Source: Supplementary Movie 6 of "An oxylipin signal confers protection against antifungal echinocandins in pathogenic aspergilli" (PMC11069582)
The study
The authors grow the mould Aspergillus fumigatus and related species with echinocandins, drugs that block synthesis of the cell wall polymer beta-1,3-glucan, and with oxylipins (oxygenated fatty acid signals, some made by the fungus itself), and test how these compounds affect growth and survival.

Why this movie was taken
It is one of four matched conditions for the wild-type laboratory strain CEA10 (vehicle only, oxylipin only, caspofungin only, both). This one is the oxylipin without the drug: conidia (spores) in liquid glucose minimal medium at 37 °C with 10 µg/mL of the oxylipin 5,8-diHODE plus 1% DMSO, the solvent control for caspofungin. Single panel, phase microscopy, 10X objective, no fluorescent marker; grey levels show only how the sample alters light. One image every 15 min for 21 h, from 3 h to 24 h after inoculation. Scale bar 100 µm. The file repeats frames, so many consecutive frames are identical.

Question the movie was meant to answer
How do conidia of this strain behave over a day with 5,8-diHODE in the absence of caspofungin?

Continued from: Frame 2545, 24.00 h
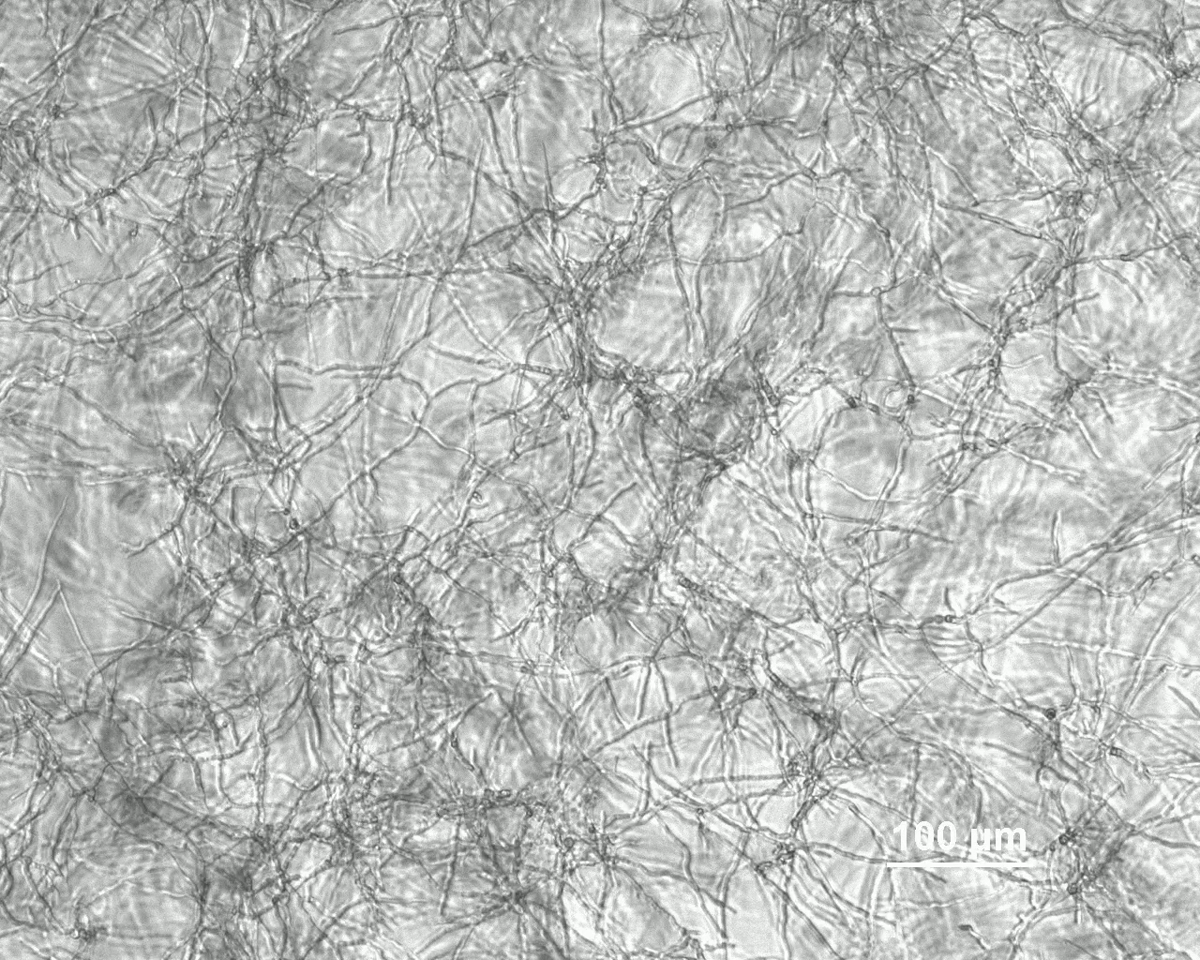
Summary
*Aspergillus fumigatus* conidia grow in two modes: even swelling all around the cell, then polarised growth, in which vesicles concentrate membrane and wall synthesis at a tip. From 3 to about 8 h the conidia stayed round and swelled steadily, while more settled from the liquid, raising the number in view from about sixty to nearly ninety. The first one-sided bulges appeared by 8.45 h, and about three-quarters had polarised by 11.17 h. Leading tubes gained about 10 µm per hour at first, then 20-25 by 13.80 h, when many spores had opened a second growth site. The first probable lateral branches appeared near 12 h and multiplied from 14.7 h, turning germlings into branching mycelia. Leading tips reached about 30-50 µm per hour by 17-18 h, and two thin hyphae crossed open ground at roughly 60-90 µm per hour between 19 and 21 h. Colonies overlapped by 19.59 h. Two followable leaders slowed from about 40 µm per hour and stopped near 22.2 h, and other in-focus tips barely moved afterwards, while hazy layers thickened around them. The mycelium remained structurally intact at 24 h.

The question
With 5,8-diHODE and no caspofungin, nearly all conidia germinated, elongated, branched and built a dense mycelium within a day, with no visible bursting. The movie answers this descriptive question clearly: the 3.00, 8.45, 11.17, 16.47 and 19.59 h frames show the sequence, and the 24.00 h frame the intact endpoint. In the caspofungin-only movie, many germlings fade to pale ghosts, and nothing like that was seen here. Survival is still answered only partly, because there is no viability marker and haze hides much of the late mat.

The oxylipin's own effect needs the matched vehicle movie (Supplementary Movie 5). There, leading hyphae extended faster between 13.8 and 14.8 h (about 40-65 µm per hour, against 17-35 here) and at 16.5 h were long and sparsely branched, whereas here they were shorter and bushier. This fits the hyperbranching with stunted apical growth reported for 5,8-diHODE, with branching also induced in CEA10 (PMC7557911). It rests on one field each, with more conidia in this one, and branches were judged by eye. Germination may have started slightly later here than in vehicle, but had caught up by about 11.5 h. Followed in-focus tips also slowed late in the vehicle movie, so the late slowdown is probably not caused by the oxylipin.

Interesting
1. The oxylipin may shift growth from one leading tip to many. Hyphae here were shorter and bushier than in vehicle, and one carried a comb of branches about 15-25 µm apart at 16.47 h. Even here, though, a late germling held back: its first clear side branch appeared only near 18.3 h, beside the spore, while its main tip kept advancing. Confidence in the difference between the two fields is fairly high, but that the oxylipin causes it is only moderately certain. Age-matched branch counts per hyphal length in replicate fields at equal spore density, with septum and vesicle markers and a dose series, would test it.

2. Several early-polarising conidia were already among the largest and darkest at 5.72 h, and smaller ones mostly lagged. Size or metabolic state may set germination order. Confidence is low to moderate, because conidia span few pixels. High-magnification tracking of spores settled together, with a metabolic reporter, would test it.

3. Two distant in-focus tips stopped within the same half hour near 22.2 h, one with open space ahead of it in the focal plane. That favours a shared cause such as glucose or oxygen depletion over collision alone, but the cause is a guess. The slowing of these tips is fairly certain; a slowdown of the whole mat is not, because the surrounding layers kept thickening. Lower inoculum, medium replacement, oxygen sensing and three-dimensional imaging would separate the explanations.

